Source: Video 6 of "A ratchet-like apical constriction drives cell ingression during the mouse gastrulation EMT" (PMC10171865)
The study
The authors culture intact mid- to late-streak mouse embryos (E7.5) and film the epiblast, an epithelial layer, at the primitive streak, where cells leave the layer to form mesoderm. They measure how the apical (cavity-facing) surfaces and cell-cell junctions of these cells behave over time.

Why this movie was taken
It follows a single epiblast cell in detail. It shows computer segmentation, not raw fluorescence, made from maximum projections of confocal z-stacks; the reporter is most likely ZO-1-GFP, which marks tight junctions (not stated in this caption). No mutation or drug treatment is mentioned. White lines are segmented cell outlines. Three panels show the same cell: left, filled by apical surface area (black to pale yellow/white, 0-50 µm²); middle, filled by rate of area change (blue expansion, black zero, red contraction, -3 to 3 µm²/min); right, each junction coloured by length (dark to pale, 0-10 µm). One image every 5 min, 0 to 40 min on the printed clock; many file frames are repeats. No scale bar.

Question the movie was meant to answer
How do the apical area, its rate of change and the length of each junction of this cell vary over time?

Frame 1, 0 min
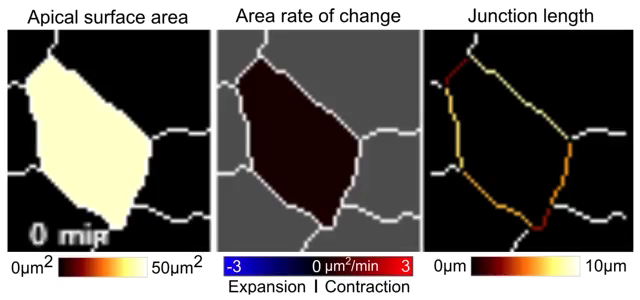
The subject is one epiblast cell at the primitive streak of a mid- to late-streak mouse embryo, seen from the cavity side. The epiblast is a polarized epithelium, and its cells are joined around the apex by a belt of tight and adherens junctions that is coupled to actomyosin. To become mesoderm, a cell must shrink this apical surface, give up its junctions and leave basally, while its neighbours keep the sheet sealed. In other epithelia, apical shrinkage is often driven by myosin pulses, with ratchet-like steps holding the gains, and junctions may shorten evenly or one at a time. The movie tests which pattern this cell follows by tracking its area, rate of change and each junction. The outlines probably come from ZO-1, so they report the junctional belt and not the cell body or myosin itself.

At 0 min the cell is still fully integrated, with a broad apex near the top of the 50 µm² scale and an almost zero rate, barely on the contraction side. It meets its neighbours at six junctions of very unequal length: two short ones at opposite ends, three intermediate, and one long side of roughly 7-8 µm. The apex is therefore elongated, and this frame alone cannot show whether the short junctions are shrinking.

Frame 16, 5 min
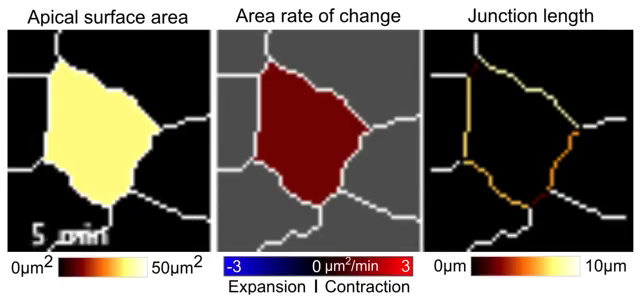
The cell has begun constricting its apex. The contraction rate rises from almost zero to about 1.4 µm²/min, and the area drops to a little below 40 µm², a loss of some 7 µm² in 5 min.

The perimeter does not shorten evenly. The two junctions that were already short, at opposite ends, lose the largest share of their length, the upper one falling to roughly 1 µm, while the left and long upper-right sides change little. Contraction along the original long axis makes the apex less elongated. This begins to answer the open question about the short junctions, although pixel-sized errors matter at these lengths.

Local actomyosin pulling on a few junctions would probably give this pattern; a uniformly tightening belt fits less well. Pushing or pulling by neighbours could also contribute, since myosin is not shown. All six contacts persist, so no neighbour has been lost, and one step cannot show whether the gain will be held.

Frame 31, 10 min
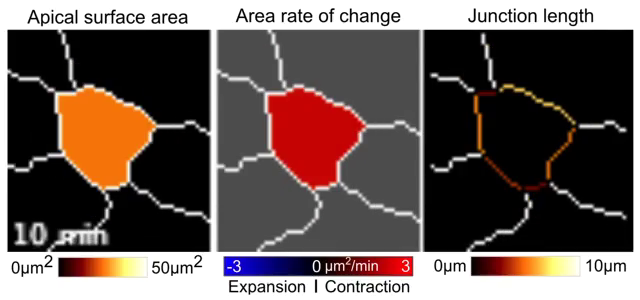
The cell is constricting faster and has kept its earlier gain. The mapped contraction rate climbs to a little over 2 µm²/min and the apex falls from just under 40 to about 25 µm², so some 13-14 µm² of cavity-facing surface is lost in 5 min (an average near 2.7 µm²/min) with no visible re-expansion. Coarse sampling could still miss a brief relaxation.

The shortening has moved to different junctions. The lower-left, left and long upper-right contacts, which had barely changed before, each shrink by roughly 30%; the length map makes the lower-left loss larger, about half. The right side changes little, and the two short end junctions stall rather than disappear. Different groups of junctions thus shorten at different times, which fits actomyosin pulling on different edges in turn and weakens the idea that contraction is confined to the shortest ones. Neighbours could still contribute, since myosin is not shown.

All six contacts persist, and the neighbours' junctions follow the shrinking apex inward, so the sheet remains sealed.

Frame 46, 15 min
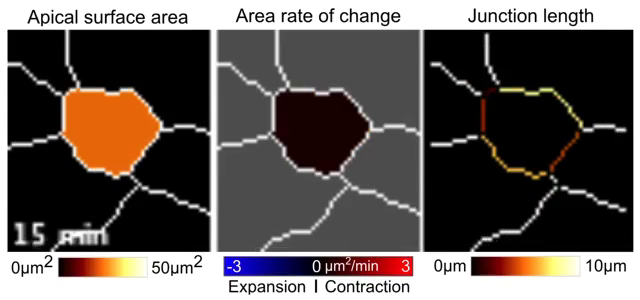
The cell pauses constriction but loses its first neighbour. The contraction rate falls from a little over 2 µm²/min to just above zero and the apex stays just under 25 µm², so this is a plateau that holds the earlier gain. Fast shrinkage followed by a pause fits stepwise, ratchet-like constriction, which in fly gastrulation goes with myosin that persists after a pulse (PMC4445457). One cycle is thin evidence, and 5 min sampling cannot resolve individual pulses.

The short bottom junction, which had only stalled, is now gone. The two flanking neighbours meet in a new contact of under 1 µm beneath the cell, leaving five junctions. This is a T1-like exchange that keeps the outlined network closed, without a visible gap.

The remaining junctions do not behave alike. The left side keeps shortening, from about 3.8 to 2.4 µm, although the area has paused; the lower-right side shortens too, and the upper short one shrinks slightly. The lower-left contact lengthens by about half, mostly because its neighbour has taken over the edge of the lost cell, and the long upper side extends by about a sixth. Area can therefore be held while individual edges are not, probably through local differences in tension, with neighbours possibly contributing.

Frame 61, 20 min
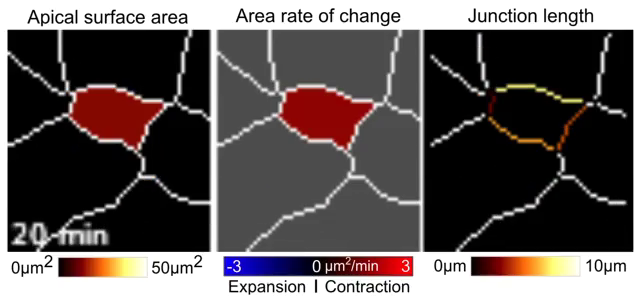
The cell leaves its plateau and takes a second constriction step, which strengthens the ratchet-like reading: contraction returns to about 1.7 µm²/min and the apex falls from just under 25 to about 14 µm², with no re-expansion between the sampled steps.

The cell also loses a second neighbour. The short upper-left junction has disappeared, and the two flanking cells now meet in a tiny new contact, leaving four junctions. The contact formed by the first exchange has roughly doubled, to about 1.7 µm, and the outlined network stays closed. At the cell's right tip the boundary between its upper and right neighbours now forks a fraction of a micrometre away, so a further cell lies close without yet touching.

Only the left junction shortens clearly among those remaining, by about half, continuing a decline that also ran through the pause. The upper and lower sides lose under a tenth, the right side holds, and the apex narrows into an elongated shape. The shorter perimeter, mainly the left side and the lost junction, would account for about three quarters of the area loss if shape had not changed; narrowing accounts for the rest. Junctional shortening, medial apical actomyosin pulling inward and pressure from neighbours could each contribute; outlines alone cannot separate them.

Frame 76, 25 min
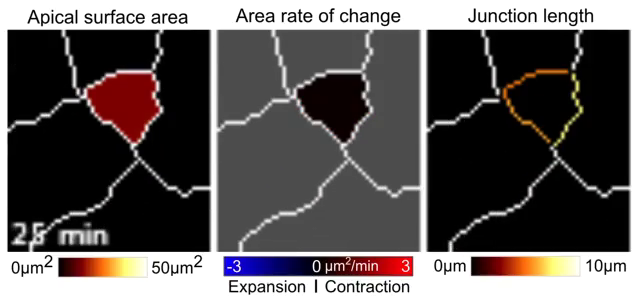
The cell pauses a second time and again holds its gain: contraction falls from about 1.7 µm²/min to just above zero, with the apex at about 13 µm², slightly below its last value. Two fast steps, each followed by a plateau without re-expansion, strengthen the ratchet-like reading.

During this pause it probably loses a third neighbour. The left junction, once over 5 µm and shorter at every time point since, is gone, and its flanking neighbours now meet over a very short contact at the cell's left tip. Its steady loss through both steps and pauses suggests this edge was dismantled on its own schedule, not only as part of the area steps.

Three segmented junctions remain, but this count is uncertain. The upper contact shortens by a quarter to a third, while the right one grows from about 3 to 5.5 µm and acquires an outward kink. Below the kink it keeps close to its old length, and the boundary that forked off toward the right at 20 min is no longer outlined. The right side may therefore span two neighbours, one newly contacted, with the boundary between them missed; alternatively one neighbour has spread along the cell. An upper-left boundary between neighbours has also gone from the outlines.

The contact below the cell has shortened by roughly half, so the first exchange is fluctuating. It persists, however, and the outlined network remains closed.

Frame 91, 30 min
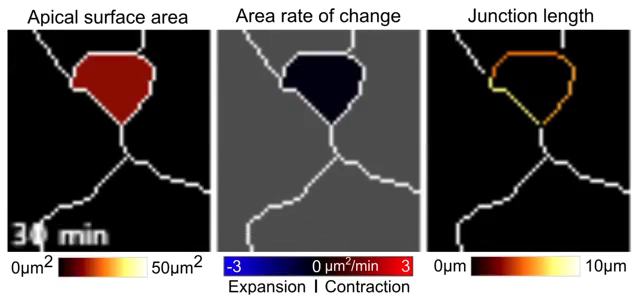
The cell stops constricting and may relax slightly: its rate crosses just to the expansion side of zero, and the apex regains roughly 1 µm², to about 14 µm². This is the first hint of reversal. It is close to segmentation error and tiny beside the 33 µm² or so already lost, so the ratchet reading holds, though perhaps not perfectly. An easing of actomyosin tension or a tug from neighbours could explain it.

The neighbour exchanges appear to be consolidating. Only one boundary reaches the cell's left tip, so the flanking cells have probably extended their new contact as the left neighbour moved away, supporting its loss. That neighbour's boundary has vanished from the outlines altogether, so a missed edge is also possible. The contact below has more than doubled, to about 2 µm, again reversing its shortening, and the three-junction outline persists without a visible gap.

The length map shows the right junction shortening by over a quarter and the lower-left one lengthening by as much, but the outlines change each by only about a tenth, so this swap is uncertain. The right side's kink has smoothed away, with still only one neighbour outlined along it.

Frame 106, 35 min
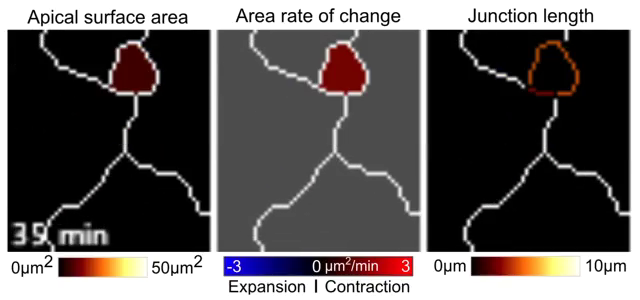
The cell takes a third constriction step. Contraction rises to about 1.4 µm²/min and the apex halves, from about 14 to roughly 7 µm², about a seventh of its starting area. The slight expansion at 30 min was therefore brief or measurement noise, not the start of a lasting reversal. Three fast steps separated by pauses now make the ratchet-like reading fairly strong for this cell, at 5 min resolution.

Shortening is again uneven. The lower-left junction loses about two thirds of its length, from some 4.6 to 1.6 µm, while the upper and right ones lose less, about a fifth in the outlines, so the cell's pointed lower end retracts into a short, flat base. The outline and length map agree that the lower-left loss is by far the largest. Locally concentrated actomyosin tension is a likely cause, though neighbours could also push.

The three junctions persist. The flanking neighbours' contact below nearly doubles in length, to about 3.6 µm, extending behind the retreating cell. The first exchange is thus consolidating, and the outlined network stays closed.

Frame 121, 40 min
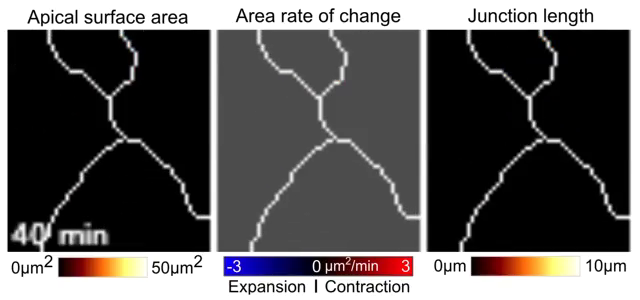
The cell has lost its last resolved apical surface: about 7 µm² disappears in 5 min, an average of at least 1.3 µm²/min, similar to the third step and slower than the fastest one. No pause is sampled between the third step and this closure, so the final phase looks less ratchet-like, although a pause shorter than 5 min could be missed.

The last three junctions all disappear within one interval; whether they collapsed together or in quick succession is not resolved. The three remaining neighbours now meet at a single vertex, a T2-like removal that leaves the outlined network closed. The flanking neighbours' contact below shortens by about a fifth but persists, so the first exchange held to the end.

Losing the apex fits detachment for ingression through the streak, probably driven by residual actomyosin tension and neighbours closing in. Basal exit itself is not shown, and a tiny apex below segmentation resolution could remain. In this cell, stepwise shrinkage and uneven junction loss reduced six sides to an outlined three before final closure.

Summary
An epiblast cell leaving the layer at the streak must give up its cavity-facing apex while its neighbours keep the sheet closed. The outlines, probably ZO-1, report its junctional belt.

This cell began with an apex of about 46 µm² and six unequal junctions. Contraction was under way by 5 min and peaked at 10 min (mapped rate just over 2 µm²/min, apex about 25 µm²). It paused at 15 min, resumed by 20 min (about 14 µm²), then held or slightly relaxed at 25-30 min. A third step reached about 7 µm² at 35 min, and no apex was resolved at 40 min.

Meanwhile the cell lost neighbours one at a time: six junctions at 10 min, five at 15, four at 20 and an outlined three at 25, though the last count may miss a vertex on the right side. The neighbours made new contacts with each other, and the last three junctions vanished within one interval. This fits stepwise, ratchet-like actomyosin constriction, but neither myosin nor basal exit is shown, 5 min sampling cannot resolve individual pulses, and neighbours may have helped.

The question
For this cell, the movie answers clearly at 5 min resolution. Apical area falls in steps: about 46, 39, 25, 24, 14, 13, 14 and 7 µm² from 0 to 35 min, then no resolved apex by 40 min. The rate alternates between about 1.4-2.2 µm²/min contraction on the map and near zero, with only a doubtful expansion at 30 min.

Junction lengths vary separately from area and from each other. The left junction shortens at every time point, through steps and pauses alike, until it is lost at 25 min. The long upper side shortens at 10 min, extends during the first pause, then shortens again. The lower-left side lengthens at 15 min mainly by taking over a lost neighbour's edge. Individual lengths are less certain for the right and lower-left junctions at 25-30 min, where outline and length map disagree and boundaries between neighbours drop out. One cell cannot establish the general pattern, and the movie does not show the cause.

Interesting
1. The two shortest junctions at 0 min were the first two lost, but the third loss was the left junction, initially over 5 µm and among the longer ones. Initial length is therefore at best a partial predictor; sustained shortening may matter more. Confidence is low in one cell. Track many cells from before constriction and test whether initial length, shortening rate or junctional myosin predicts the order of loss.

2. Two of the three neighbour losses appeared during pauses (15 and 25 min), one during a fast step (20 min), and the left junction shortened throughout. Junction removal may be partly independent of area contraction, perhaps using separate medial and junctional myosin pools, as described in fly germband extension (PMC7043108). Confidence is low to moderate, because 5 min sampling blurs the order. Image myosin and ZO-1 together every 10-20 s and ablate each pool locally.

3. The new contact below the cell lengthened and shortened repeatedly (about 0.8, 1.7, 0.9, 2.0, 3.6 and 2.9 µm) but persisted. The neighbours may therefore seal the sheet by active, fluctuating remodelling. Persistence is fairly certain; the fluctuations are less so at pixel scale. Measure junctional recoil after laser cuts, and compare mosaic embryos with reduced myosin activity only in neighbours.

